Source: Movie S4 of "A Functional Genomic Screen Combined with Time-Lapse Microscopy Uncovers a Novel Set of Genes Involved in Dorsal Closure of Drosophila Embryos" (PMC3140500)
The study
The authors inject Drosophila embryos with double-stranded RNA to silence genes one by one and film dorsal closure, the stage of mid-embryogenesis when two epithelial sheets move towards the dorsal midline over a tissue called the amnioserosa. One gene, pebble (pbl), which encodes an activator (GEF) of Rho-family GTPases, is then studied using a mutant allele.

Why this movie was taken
To film closure live in a pbl mutant beside a control. Left panel: wild-type control embryo. Right panel: embryo homozygous for pbl3, a strong loss-of-function (hypomorphic) allele. Both are dorsal views. The single grey channel is the EGFP protein trap ZCL0423, which labels the leading edge of the dorsal-most epithelial (DME) cells, the first row of each sheet. The clock, printed in the right panel, runs from 0 to 128 min over 33 frames (about 4 min per frame if evenly spaced). Scale bar 50 µm. The caption does not state which end is anterior.

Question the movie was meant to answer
How do the position and shape of the labelled leading edge change over time in each embryo, and do the two embryos differ?

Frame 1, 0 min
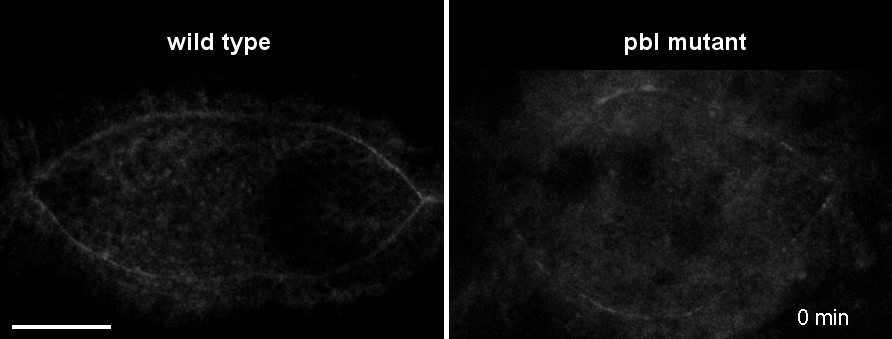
Dorsal closure seals a natural gap in the embryo's back. Two epidermal sheets flank the amnioserosa, and their first-row DME cells carry the ZCL0423 trap at the leading edge. From other work, amnioserosa cells pull on the sheets by contracting apically and later leaving the surface, an actomyosin cable along the leading edge tightens like a purse string, and DME protrusions zip the sheets together at the two corners (canthi). Rho-family GTPases govern much of this actin and myosin activity. Pebble activates Rho1 for cytokinesis, so pbl mutants are also known to have fewer, larger, often multinucleate epidermal cells. The movie tests whether the sheets can still advance and stay orderly.

At the start both embryos are open. In the control, the two leading edges form nearly continuous smooth arcs meeting at sharp canthi, an eye about 200 µm long and 80 µm wide, as expected when tension along the edge is balanced and the corners are ready to zip. The mutant opening is shorter and wider, roughly 165 by 115 µm if the scale is shared, with marker only in broken stretches. Its edges already converge on a blunt corner at one end, while the other end is too faint to trace. This could reflect a disorganised DME row, weaker edge tension or an earlier stage, since canthi are rounded before closure begins (PMC7642946); haze and focus may also hide some of the edge.

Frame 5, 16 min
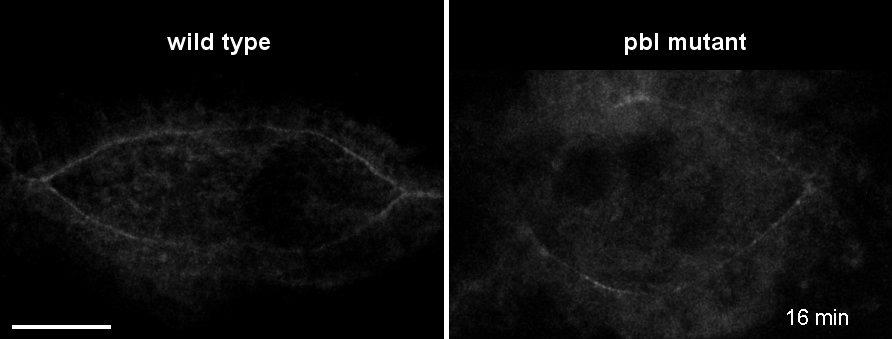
Both embryos are closing. In the control, the opening narrows from about 83 to 62 µm in 16 minutes, so each sheet advances about 0.6-0.7 µm per minute. It also shortens by roughly 15 to 20 µm: both canthi move inward, leaving a bright seam behind them where opposing DME rows have met. Narrowing fits amnioserosa contraction plus cable tension, and corner shortening fits zipping, though this marker shows none of these forces directly. The edge stays smooth, so neighbouring DME cells are still advancing together.

The mutant opening narrows by a similar amount, from about 115 to 98 µm, and shortens from about 165 to 145 µm if the scale is shared, so loss of most Pebble activity has not stopped the sheets here. The sheets do not contribute equally: one advances about 11 µm and the other about 5 µm. The visible canthus has sharpened, and the marker along one sheet is more continuous, which weakens the earlier reading of a broken edge; better focus could contribute. The other end remains blunt, and no zipped seam is evident, so closure may be at an earlier stage or its zipping may be weaker.

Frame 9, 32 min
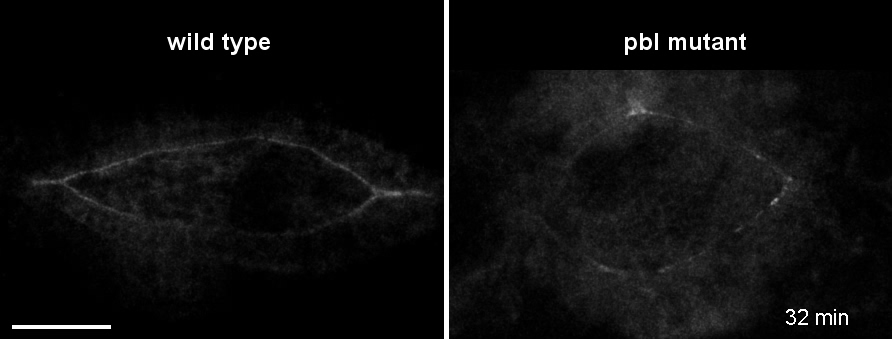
Both embryos keep closing, but the control is zipping into a narrowing slit while the mutant mainly shrinks as a rounded hole. In the control, the opening narrows from about 62 to 50 µm, slower than before at about 0.4 µm per minute per sheet. It shortens by roughly 20 µm as both canthi move inward, leaving longer marked seams between opposing DME rows. The edges also straighten toward the corners, consistent with zipping holding back the canthi while tension flattens the arcs.

The mutant sheets are not slower: if the scale is shared, their gap falls from about 98 to 80 µm. Its opening is now about as wide as the control's was at 0 min but only about 120 µm long against nearly 200 µm, so an earlier stage alone no longer explains the rounder shape. Its distinct canthus moves inward about 10 µm, yet no clear seam appears behind it, so contraction of the whole opening could explain that shift without zipping. On one sheet, a smooth bright arc of marker gathers between 20 and 24 min into a pointed notch, probably bunched or lagging DME cells. The opposite edge is patchy again, so the better continuity at 16 min did not last; haze still limits this reading.

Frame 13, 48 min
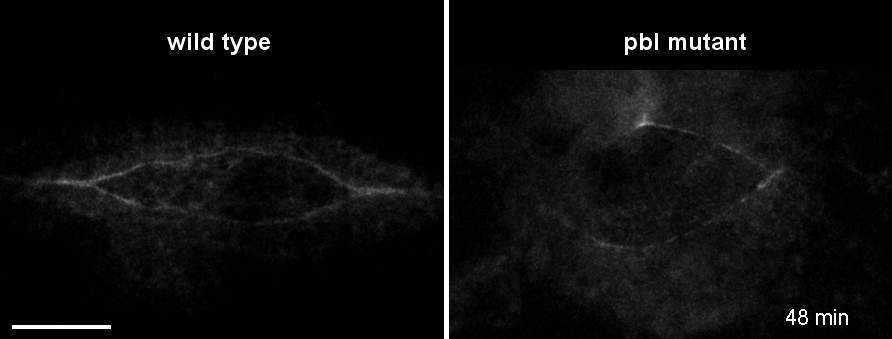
The control is now closing increasingly by zipping. Its sheets approach at the same pace as before (gap about 50 to 37 µm, roughly 0.4 µm per minute per sheet), but the opening shortens by about 25 µm, from near 155 to 130 µm, with both canthi moving inward as the marked seams lengthen. As the slit narrows, the DME rows meet at a shallower angle, so each small advance brings more opposing cells within reach, which probably explains the faster shortening.

The mutant sheets still advance at least as fast: the gap falls from about 80 to 61 µm if the scale is shared, with the sheet opposite the notch covering about twice the distance of the notch itself. Its visible canthus changes from a blunt corner to a sharper point, and the marker there gathers into a short, thick streak. This may be the first seam, weakening the idea that zipping is absent, but crowded DME cells could look the same. The notch persists and now carries a short marked spike, a few micrometres long, pointing outward into the epidermis, as if bunched cells were being puckered. The edge between notch and canthus straightens, suggesting that this stretch bears tension. The other end shows briefly at 40 min as a blunt, rounded arc, then fades.

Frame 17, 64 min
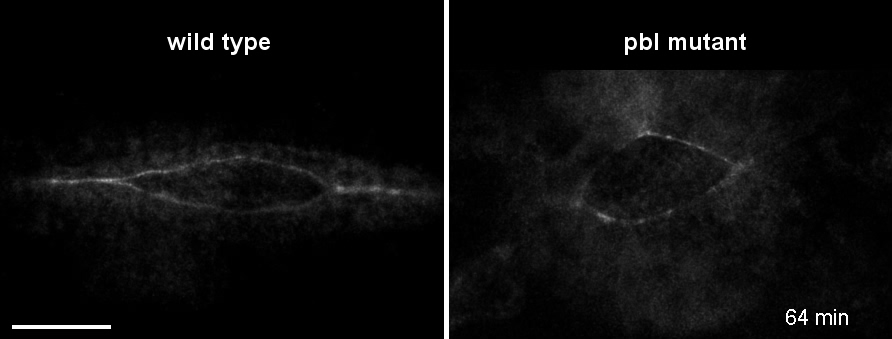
The mutant opening is now contracting in both dimensions, while the control keeps zipping as its sheets slow. In the control, the gap falls from about 37 to 27 µm (roughly 0.3 µm per minute per sheet), yet the opening loses another 25 to 30 µm of length as opposing DME rows extend both seams. Corner closure therefore dominates increasingly.

The mutant gap falls from about 61 to 45 µm if the scale is shared. Most of this comes from the sheet opposite the notch, which moves about 13 µm against 4-5 µm at the notch. This imbalance has been present since the start, before the notch formed, so the notch did not create it; one sheet may meet more resistance, or the embryo may lie slightly rolled. The distinct canthus retreats about 17 µm without leaving a growing seam, and the thick streak from 48 min proves to lie mainly along one edge, so it was probably not a seam. Contraction of the whole opening, probably by amnioserosa pull and edge tension, fits better than efficient zipping. The other end is now visible as a blunt corner moving inward.

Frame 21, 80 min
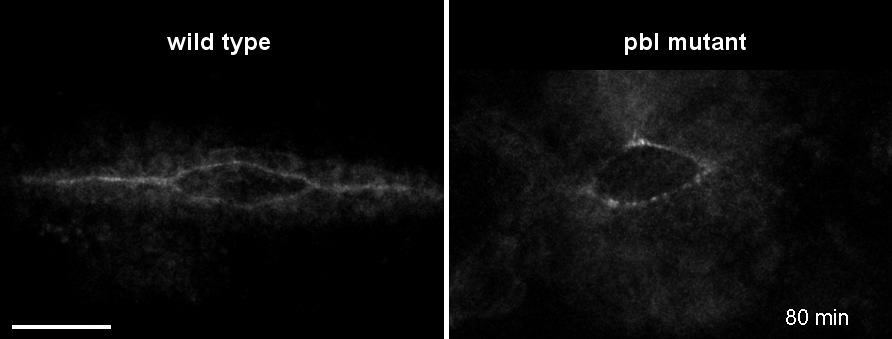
The control now closes almost entirely by zipping, mostly from one end. Its gap narrows only from about 27 to 22 µm, while the opening loses about 35 µm of length. One canthus advances about 25 µm, most of it in a burst between 72 and 80 min, and the other about 10 µm. A continuous seam of joined DME rows follows the faster canthus, so corner adhesion, helped by amnioserosa pull, probably sets the pace. Unequal ends are normal: in wild-type embryos the anterior canthus zips about 45% faster than the posterior one (PMC7642946).

The mutant opening shrinks with little change of shape, from roughly 80 by 44 to 60 by 31 µm if the scale is shared. The notch keeps advancing at its earlier pace, about 4-5 µm, against about 9 µm for the opposite sheet, so it is not a fixed anchor. Its small marked spur persists, perhaps a pucker of bunched DME cells. The marker becomes clearly beaded along the opposite edge; wild-type edges are also beaded with this trap, so this need not be a defect. It thickens around the distinct canthus, probably because DME edges crowd as the perimeter shortens. That canthus moves inward about 16 µm without a clear seam behind it, again favouring whole-opening contraction over efficient zipping.

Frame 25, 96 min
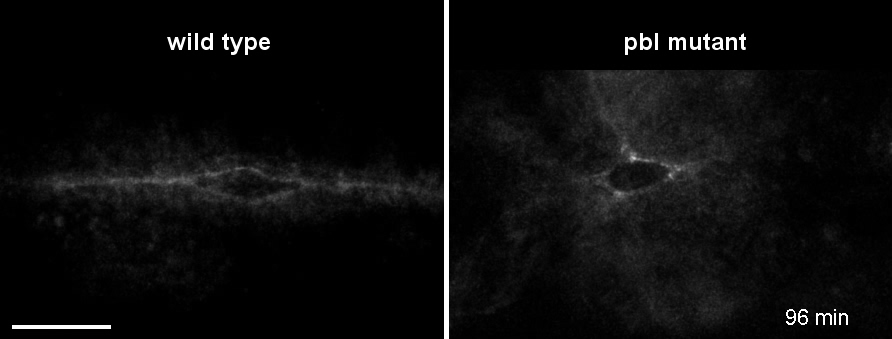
The mutant opening is now contracting faster than the control's and has overtaken it. If the scale is shared, it shrinks from about 57 by 31 to 33 by 17 µm, losing roughly two-thirds of its area while keeping its proportions. The notch and the opposite sheet advance equally, about 6-7 µm each, as whole-opening contraction predicts.

The notch spur lengthens into the epidermis, and from 92 min a thin marked tail trails outward from the distinct canthus, with fainter lines at the other corner. The tail could be a first seam, softening the earlier case against zipping. However, lines radiating from three places also suggest epidermis puckering as a tightening rim gathers it. Fewer, larger DME cells, expected in pbl mutants, may be harder to pack evenly.

The control keeps zipping, but more slowly: it loses about 16 µm of length as its gap falls from 23 to 17 µm. Both canthi contribute, so the earlier one-sided burst was not sustained.

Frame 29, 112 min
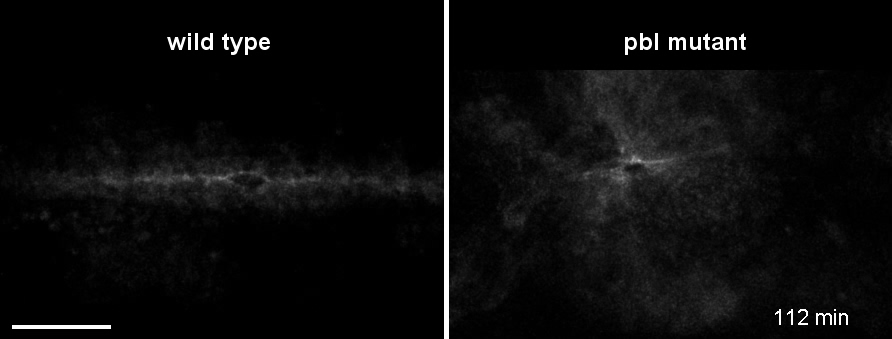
Both embryos are in the last phase of closure, and the mutant now also joins its sheets along a line. In the control, zipping speeds up again: the opening falls from about 55 by 17 to 17 by 8-10 µm, mostly between 96 and 104 min. Both canthi contribute about equally, leaving a straight midline seam. With the rows this close, short DME protrusions can probably bridge the gap, although the marker does not show them.

The mutant opening shrinks from about 33 by 17 to 10 by 4 µm if the scale is shared, losing about 90% of its area. The notch side barely moves, while the opposite sheet advances about 9 µm to meet it. The distinct canthus moves inward about 12 µm, and a single marked line now runs along the former notch-side rim, where two edges bounded the opening at 96 min. The sheets have therefore met along that stretch, which makes the earlier tail more likely a seam, so mutant zipping is late or faint rather than absent. Marker also persists at the notch and on the opposite side, so the epidermis still appears gathered around the closing point, unlike the control's even seam.

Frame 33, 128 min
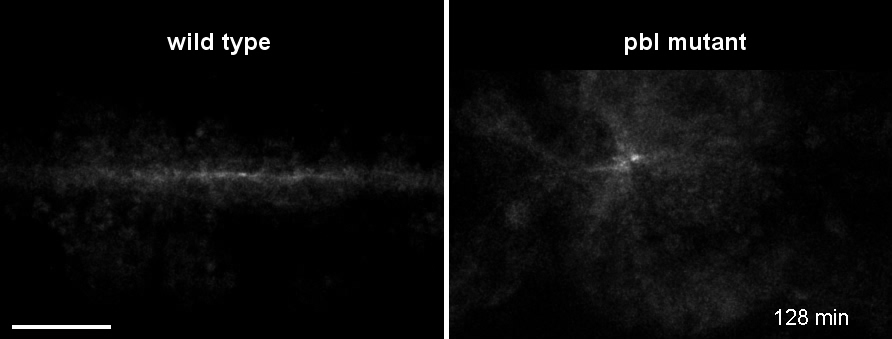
Both embryos finish closing, but their sheets join in different patterns. In the control, the last opening shrinks to a speck by 120 min and is gone by 124 min, leaving opposing DME rows meeting along a straight, nearly continuous seam, as expected when zipping brings matching cells together in order.

The mutant gap is already hard to detect at 116 min, slightly before the control's. Its marker then gathers into a compact focus joined by an oblique step to a short line, with bands still radiating into the epidermis. The sheets therefore appear puckered around one point and slightly misaligned, probably because fewer, larger DME cells cannot match evenly. The line at the formerly distinct canthus fades; loss of leading-edge organisation after fusion could explain this, but so could focus.

Strong pbl loss thus did not block or clearly slow closure in this embryo; it altered its geometry. Residual or maternal Pebble, or other Rho activators, may supply the necessary force.

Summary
Dorsal closure joins two epidermal sheets over the amnioserosa. In other work, amnioserosa contraction and leading-edge actomyosin tension draw the sheets together, and DME protrusions zip the corners. The movie shows edge movements, not these forces.

In the control, smooth marked edges enclose an eye about 200 by 80 µm at 0 min. Each sheet advances at about 0.6-0.7 µm per minute at first, 0.4 from 16 to 48 min and less than 0.2 by 80 min. Seams lengthen from both canthi, and zipping increasingly dominates. The opening is about 55 by 17 µm at 96 min, 17 by 8-10 µm at 112 min and gone by 124 min, leaving a straight seam.

In the mutant, the opening starts shorter and wider, about 165 by 115 µm if the scale is shared, with a patchy edge. A notch forms by 24 min. The sheet opposite the notch covers about twice the distance of the notch side until 80 min. The opening shrinks largely as a whole, to about 80 by 45 µm at 64 min and 33 by 17 µm at 96 min. A probable seam appears late. The gap is hard to detect by 116 min, leaving marker gathered at a focus with radiating bands.

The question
In both embryos the leading edges move to the midline and meet within the movie, but the shape of closure differs. The control keeps even edges and sharp canthi, and ends as a line (0, 32, 64, 96 and 128 min). Its opening is 2.3 to 3.6 times as long as wide through 96 min; the mutant's is never more than about twice, a difference that does not depend on the scale (0, 32, 64 and 96 min). If the scale is shared, the mutant opening is also only about 60% as long as the control's when the two are equally wide, so an earlier stage alone does not explain its shape. The mutant edge is patchy and notched, and it ends puckered (32, 64, 96 and 128 min).

The answer is partial. The difference in shape is clear for this pair, and the pbl RNAi embryo in the same study's Movie S3 also has a rounder, shorter opening than its control. Relative speed and timing are less secure, because the scale may not be shared and the starting stages may differ. One mutant embryo, with haze over its edge, cannot establish the cause.

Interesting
First, the mutant sheets approach almost steadily, losing 12-19 µm of gap per 16 min through 112 min, while the control's slow throughout. Weak zipping alone is not a sufficient explanation: slowed zipping often leaves a long, cigar-shaped opening (PMC7642946), whereas this one is short. A shorter starting opening that contracts along both axes fits better. Confidence is moderate for the pattern and low for the cause. Laser cuts of the amnioserosa, edge and canthi, in stage-matched embryos with labelled myosin, would test it.

Second, the notch moves inward, carries an outward spike by 48 min that lengthens after 80 min, and ends among the radiating bands. Oversized DME cells may pack poorly there. Companion movies S6 and S8 show large epidermal cells in pbl3 embryos fanning out from puckered points, and other large-cell mutants bunch DME cells, form poor canthi and scar (PMC7642946). Confidence is high that the notch persists, moderate that large cells are involved. A membrane and nuclear label, plus pbl rescue confined to the epidermis, would test it.

Third, control zipping is uneven: one canthus bursts forward between 72 and 80 min and nearly pauses to 84 min, and both ends surge between 96 and 104 min. Adhesion may proceed stepwise, perhaps segment by segment. Confidence is low, since focus shifts how the corner is read. Faster imaging with actin and segment markers would test it.

